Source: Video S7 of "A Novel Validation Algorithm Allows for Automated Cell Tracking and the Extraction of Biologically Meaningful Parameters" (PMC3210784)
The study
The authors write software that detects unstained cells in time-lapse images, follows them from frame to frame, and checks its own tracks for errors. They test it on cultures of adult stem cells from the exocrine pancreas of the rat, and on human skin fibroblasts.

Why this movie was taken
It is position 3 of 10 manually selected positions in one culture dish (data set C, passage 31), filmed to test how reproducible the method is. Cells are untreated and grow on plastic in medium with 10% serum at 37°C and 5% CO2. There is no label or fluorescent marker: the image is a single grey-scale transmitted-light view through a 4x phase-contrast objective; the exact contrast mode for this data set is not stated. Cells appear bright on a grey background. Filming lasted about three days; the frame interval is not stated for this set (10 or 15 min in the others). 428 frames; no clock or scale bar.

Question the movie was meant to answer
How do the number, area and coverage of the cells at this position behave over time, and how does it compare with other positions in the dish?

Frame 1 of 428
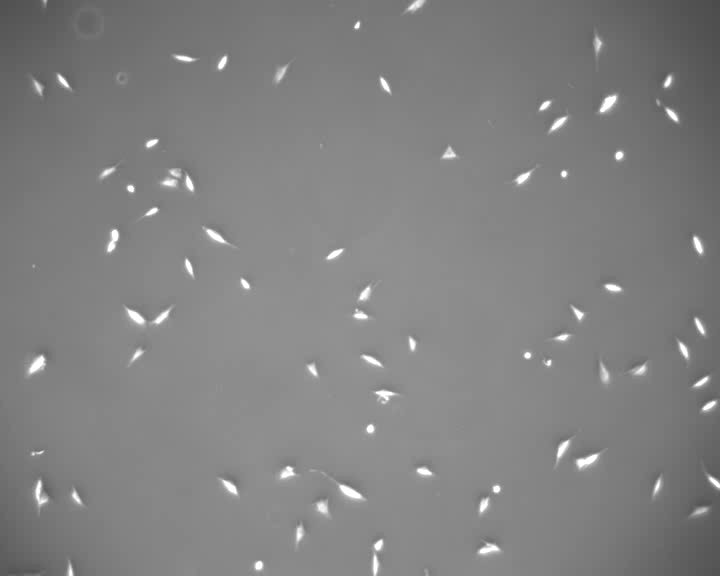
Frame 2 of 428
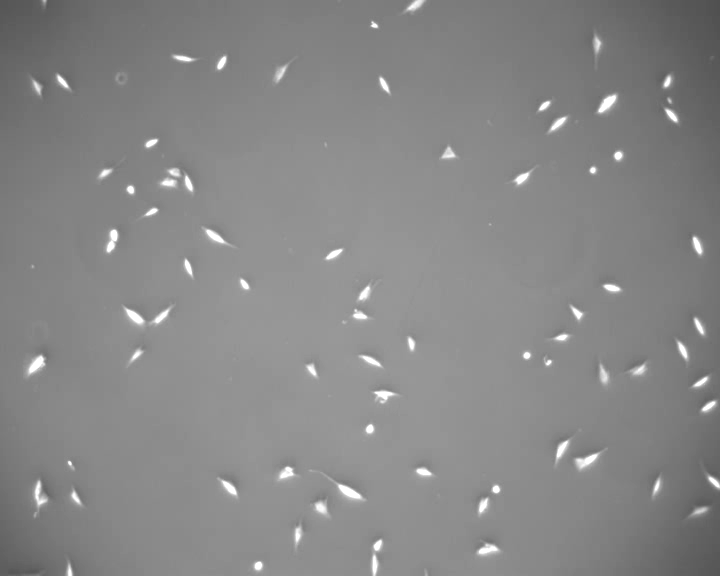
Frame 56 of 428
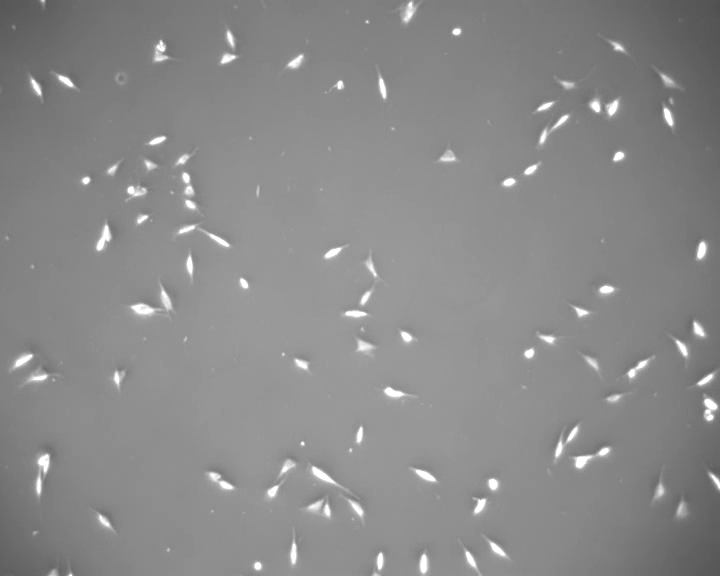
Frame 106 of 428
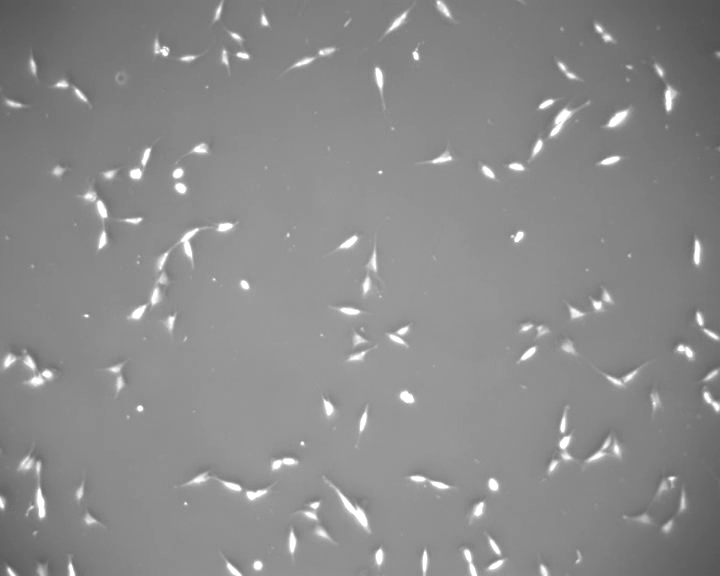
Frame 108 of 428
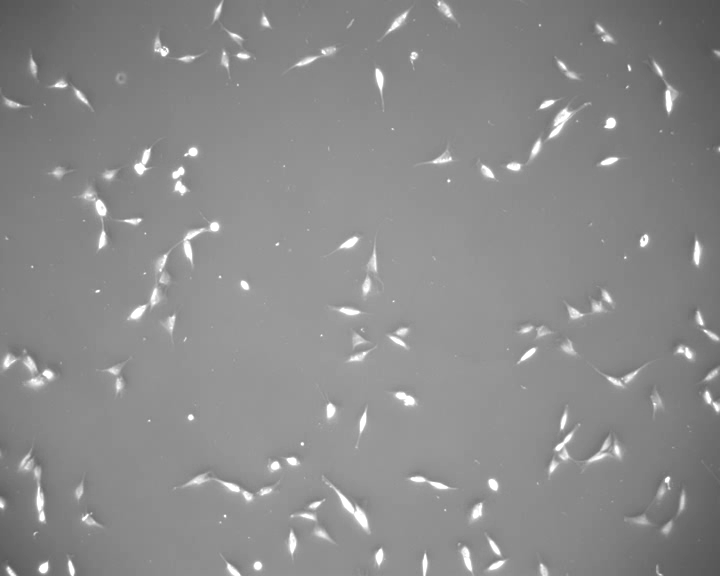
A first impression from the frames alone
Isolated founders wait much longer for their first division than their descendants do. The upper spindle and the lower-centre spindle first divide at about frames 110-135, so both went at least about 20 h undivided, yet followed descendants divide again after roughly 9-10 h. The spindle right of centre waits at least 41 h and its daughters about 13 h. In each case the founder's birth is not seen, so its cycle is only a minimum. Population growth is also slowest at the start. This could be recovery from replating, or cells growing poorly when alone and speeding up once neighbours or conditioned medium are present. The notes treat the slow tailed spindle as one exception; it may be the extreme of a general founder delay. These founders were noticed because they stand out, so selection bias is possible.

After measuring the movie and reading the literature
First divisions come late, neighbours or not
In one dish, 24 of 59 cells present when filming started waited longer to divide once than a typical offspring cell needs for a whole cycle, and the wait had no link to how close their neighbours were.

What cannot be tested comes first: seeding time is unknown, nothing marks cycle phase, and no dish was seeded at another density. The cause of any delay is therefore inferred.

The first reader noticed three lone cells that divided late. All three waits are real, about 20, 21 and 41 h at the 10 min per frame implied by Fig 13B. An apparent early division of one is debris.

I scored 59 of 77 detected founders by eye. Twenty-four of 59 waited more than 84 frames, the median full cycle of 42 descendants (about 14 h, so the quoted 9-10 h is only the fast edge). An unsynchronised population would put 11% there, and 2% beyond 110 frames, where 18 of 59 were found. A strict set keeps 14 of 48. Two other positions of the same dish gave 14 of 18 and 9 of 20, judged against the main movie's cycles, and all four movies start slowly.

The weak point is the benchmark. Fifteen of 55 dividing founders have no scored daughter cycle. If all were 120 frames, the expected share is 20% and the full count still stands, but the strict set does not (p=0.09). At 150-171 frames the expectation is 27-31% and little is left. Such long cycles are unlikely, as the scored 90th percentile is 108, though the paper's Fig 13C has a long tail at low density. Only 12 of 40 founders outwaited their own daughter.

Isolation finds no support. Wait and neighbour distance are unrelated here (rho 0.00) and over 97 founders in three movies (rho -0.04); eight of the twelve most isolated had divided by frame 64. Small size at frame 1 goes with a late division (rho -0.55; pooled -0.51), though not clearly in S5 alone. Thirteen cells born by frame 40 already cycle in 81 frames, but they descend from early dividers. Late founders' daughters do not cycle slower (89 vs 80.5 frames, p=0.89). Lone slow cells catch the eye because a cell that has not divided stays alone.

Best reading, about 70%: recovery after replating, with many founders small or unspread. A few near non-dividers add to the tail.

The source paper mentions an initial lag for set A and plots slow early growth, but excludes founders from its life times. The nearest work opened is on human ES cells after plating, where stage matters and contact does too. What remains new is modest: founder waits in this cell type, with no link to neighbours in one dish.

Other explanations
1. Isolation or lack of conditioned medium (~8%). For: the three named founders have distant neighbours (96, 60, 77 px). Against: no neighbour link in three movies; of 12 founders with none within 50 px, 8 divided by frame 64, and the most isolated one (100 px) at frame 16. A dish-wide early medium effect, equal for all cells, is not excluded by a distance test.
2. Random phase, conspicuous-cell selection and under-counted long cycles (~12% as the whole story). A founder that stays alone has by definition not divided. Random phase predicts 11%, but 27-31% if all 15 missing daughter cycles were 150-171 frames; that assumption is extreme, since scored cycles have a 90th percentile of 108.
3. Slow or quiescent subpopulation as main cause (~7%; likely contributor). 4/59 do not divide by frame 250 and one waits 247; without the 4, 20/55 (36%) still exceed 84 frames.
4. Imaging artefact (~3%). Debris mimics a division on founder 32; drift and duplicate frames are far too small.

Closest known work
Nearest: PMC4110749 (opened), human ES cells tracked after plating. Same: first-division time treated separately, similar later cycles, dividers biased to G2 at plating, recovery from harvesting and reseeding invoked. Differs: there contact raises the fraction dividing and isolated dividers divide early (8 h vs ~17 h); here distance has no link with the wait.
PMC3157006 (opened): muscle satellite cells first divide 24-48 h after harvest, then cycle in ~10 and ~8 h. Same pattern; differs in being activation from tissue.
PMC6695196 (opened, passages only): low-density growth read as an Allee effect, the rival mechanism at population level.
PMC13473582 (opened, term search returned nothing): no comparison possible.
PMC3210784 (source, opened). Lag after passaging is textbook knowledge.
Left as new: founder waits in this cell type, and the missing neighbour link.

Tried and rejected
Isolation as driver: nearest-neighbour distance, neighbour count, isolated vs rest (median 55.5 vs 76, p=0.37) and pooled test all null. Speeding up as density rises: null. Inherited slowness: null (n=40). Division of founder 32 at frame 60: debris. '9-10 h' cycles: typical value is ~14 h. An earlier draft listed only slow-cycling daughters and treated the benchmark as secure; the missing-cycle check weakens it and the probability was lowered. Searches for a published proliferation-assay delay found no on-target paper.

